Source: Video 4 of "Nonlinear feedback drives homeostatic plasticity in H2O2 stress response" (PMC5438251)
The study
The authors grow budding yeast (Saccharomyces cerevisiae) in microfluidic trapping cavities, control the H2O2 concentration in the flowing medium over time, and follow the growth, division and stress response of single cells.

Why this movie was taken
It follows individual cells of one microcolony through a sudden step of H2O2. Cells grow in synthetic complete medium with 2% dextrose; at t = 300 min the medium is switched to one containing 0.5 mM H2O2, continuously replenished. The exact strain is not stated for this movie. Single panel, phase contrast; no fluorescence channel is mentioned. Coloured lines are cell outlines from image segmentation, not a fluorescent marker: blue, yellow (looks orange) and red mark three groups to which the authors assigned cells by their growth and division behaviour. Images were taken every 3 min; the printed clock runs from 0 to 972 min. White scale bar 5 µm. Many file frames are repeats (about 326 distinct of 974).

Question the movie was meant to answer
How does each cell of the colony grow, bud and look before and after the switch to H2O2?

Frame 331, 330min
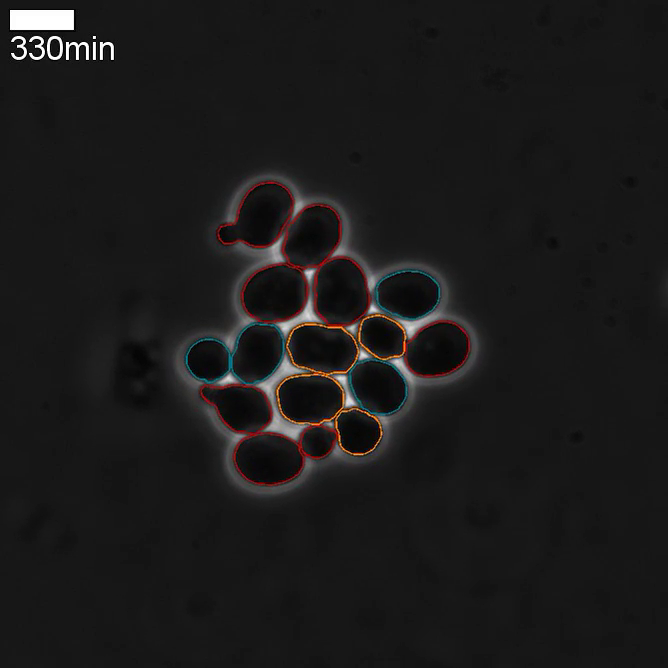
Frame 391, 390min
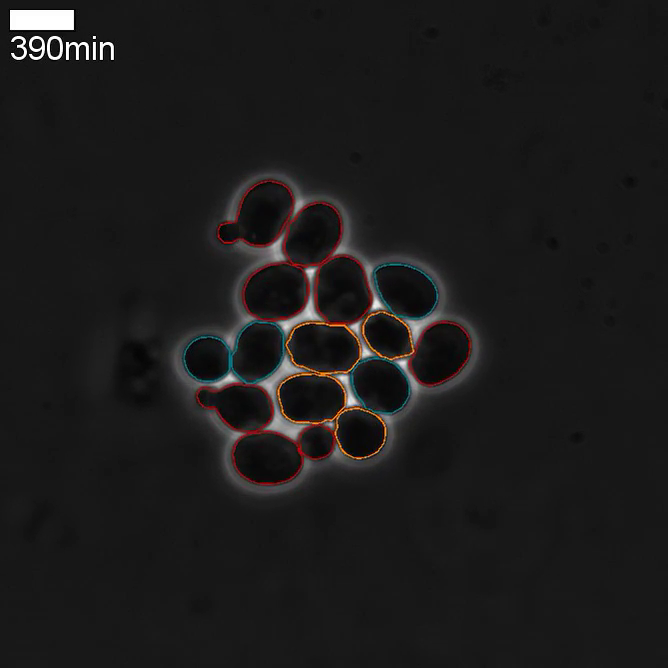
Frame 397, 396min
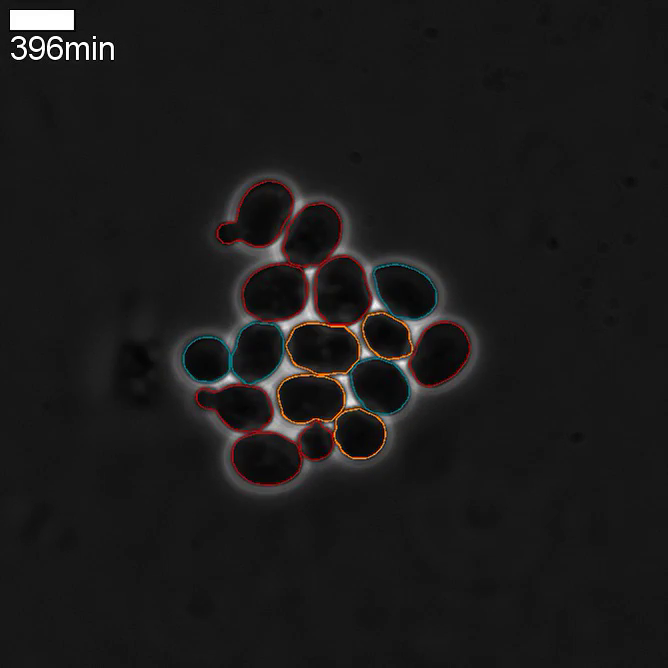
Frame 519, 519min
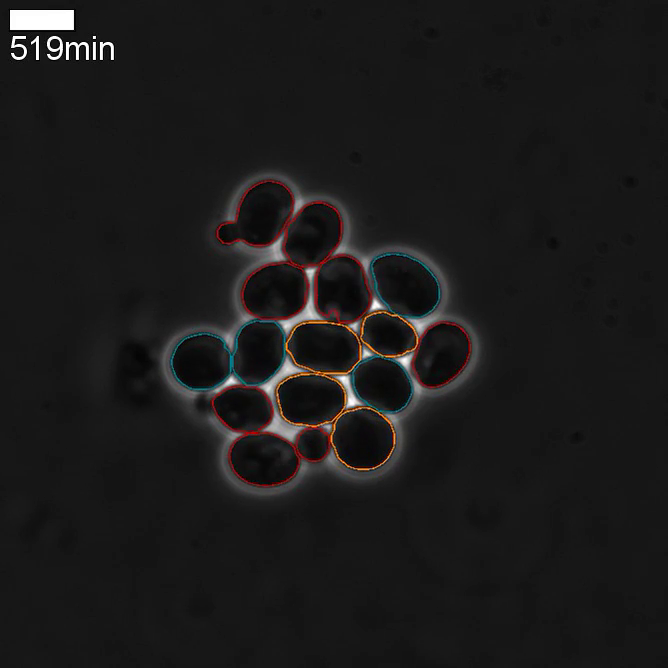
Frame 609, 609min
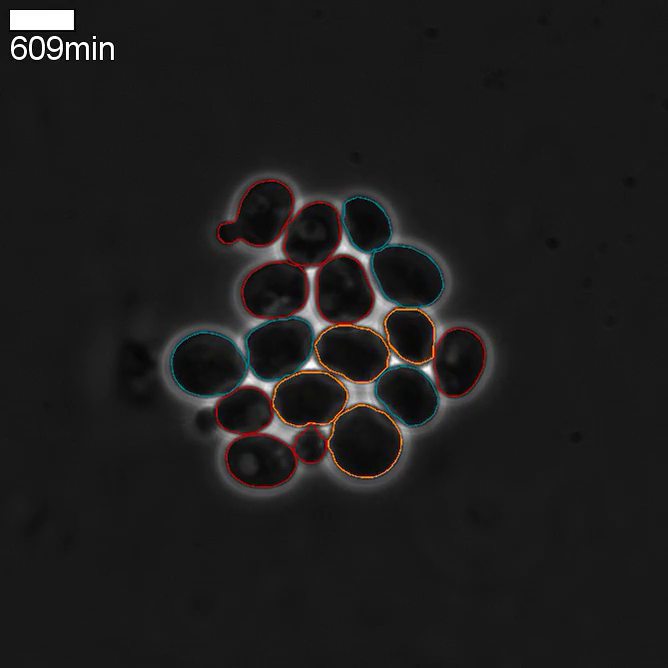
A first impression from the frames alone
Bud-emergence time relative to the switch separates recovering buds from arrested ones. Frames: three buds visible by about 288 min (far-left, lower-right, right-centre) keep expanding slowly after the step and all recover growth. Three buds that emerge around or after 300 min (topmost, lower-left, bottom) freeze small and never resume, and neither do their mothers. The gap between the two sets is only about 15-30 min. The notes report shared fate within pairs but not this timing split. Inference: cells already past bud emergence (probably S/G2) may tolerate the step better than cells caught at Start, or a bud may need a minimum size. The sample is one colony. Unbudded cells show both fates, so stage cannot be the whole rule.

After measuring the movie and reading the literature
Bud timing does not decide yeast peroxide survival
In one small yeast colony three buds that appeared around the arrival of peroxide stopped for good while three that appeared 15-25 minutes earlier kept growing, but with all eight buds and their mothers counted, and with counterexamples at a milder dose, bud timing is not shown to be a rule for survival.

What could not be tested comes first: no second 0.5 mM colony and no cell-cycle marker is supplied, so a timing rule at this dose can be neither proved nor excluded.

The narrow timing claim holds. Three buds visible from about 276-286 min kept growing; three that appeared at about 303, 303-306 and 318 min stayed small. The early three grew from about 1110-1170 px at frame 331 to 1990-3990 px at frame 697, while the bottom bud stayed near 600 px; the other two late buds were judged by eye.

The rule drawn from it is not supported. Two buds from about 247 min were left out. One (cell 34) arrested, though older than the three named survivors, which meets the first reader's refuting condition; the other (35) recovered although its mother did not. The right-centre survivor first appears at the tip of an arrested red cell, and the authors' pedigree assigns it there, with some doubt because an orange cell touches it. Two of the three survivors are in the prolonged-arrest class. Over all eight buds the split is 4/5 against 0/3 (p = 0.14); for mothers 2/5 against 0/3 (p = 0.46). If the switch was at about 310 min, as the pedigree draws it, two of the three late buds preceded it.

Evidence against my reading: all three late buds and all three of their mothers stopped. But each of those mothers was on her first bud, so division history, kinship and timing are tangled. That rival is not significant either (0/4 against 3/5, p = 0.17).

At 0.4 mM, two buds in Video 1 and two in Video 2 emerged 24-33 min after the step and regrew; one was a nub until about 489 min. Permanent arrest is rarer at that dose, so these four chosen cases reject a general requirement, not a bias at 0.5 mM. Video 3, at 0.6 mM, arrests throughout.

The source paper plots six of these eight births with fates in Figure 2-figure supplement 1 and tests only position in the cavity. No test of fate against bud age was found in the passages read or in the searches.

Inference: near-threshold variability among a few related cells, made orderly by choosing six of eight buds. Scoring bud age and mother's division count against fate in many 0.5 mM colonies, such as the 100 cells behind Figure 2C, would settle it.

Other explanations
1. Real stage effect near Start at 0.5 mM. For: 0/3 late vs 4/5 early buds. Against: cell 34, arrested mothers 2, 25 and probably 29, unbudded or newly divided cells of both fates, 4 counterexamples at 0.4 mM. About 12%.
2. Mother's division history: the 3 mothers of frozen buds (28, 30, 31, born about 160-208 min) were on their first bud, as was 29 if 36 is its bud; mothers with earlier daughters recovered in 3/5 (1, 26, 27 yes; 2, 25 no). 0/4 vs 3/5, p = 0.17, or 0/3 vs 3/5, p = 0.20. Also post hoc and not significant. About 10%.
3. Late or uneven H2O2 arrival, or position. The cavity reaches half-exchange in 21-24 s and fate does not depend on position in the cavity (p = 0.97). About 2%. The 300 vs 310 min ambiguity in the switch time remains.
4. Segmentation artefact. Excluded for the order of emergence, seen in the phase image; it limits parentage of the right-centre bud and areas of two buds. About 1%.
5. S phase at the step giving the orange class through DNA damage: the two orange buds emerged at 276-282 min, but the blue far-left bud is only a few minutes younger. Untested.

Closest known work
PMC5438251 (source; opened, passages and figures) is the nearest: same colony by my matching, same births and fates, no timing rule drawn. What is left as new is only the unproven ordering of late buds.
PMC3981086 (Tpo1 and H2O2; opened, passages): flow cytometry of G1/G2 distribution after H2O2; cites Flattery-O'Brien and Dawes 1998 (RAD9-dependent G2 arrest). Concerns where cells arrest afterwards, not whether stage at exposure sets fate.
PMC5216027 (Candida albicans; abstract only): transient G1 arrest by H2O2; other species, population level.
PMC8796137 (abstract only): desiccation-tolerant yeast are replicatively young G1 cells; same kind of question, other stress.
A paper on cell-cycle-specific signalling of oxidative lesions, known from memory, was not retrieved and is not used as evidence. No indexed paper found scoring bud age against peroxide fate; the search covers titles and abstracts only.

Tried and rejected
Repeated frames removed before tracking. Outline tracks are usable after frame 300, but earlier they lock onto neighbours for newborn cells (34, 38, 39), so emergence was read from the phase image. A minimum bud size: rejected at 0.4 mM by the regrowing nub in Video 1, untested at 0.5 mM. Position and delivery: unlikely from the authors' controls. Videos 3 and 5: no usable fate contrast. Fate of every cell in Videos 1 and 2 was not scored, as cells are unlabelled and leave the field, so no rate is claimed there.

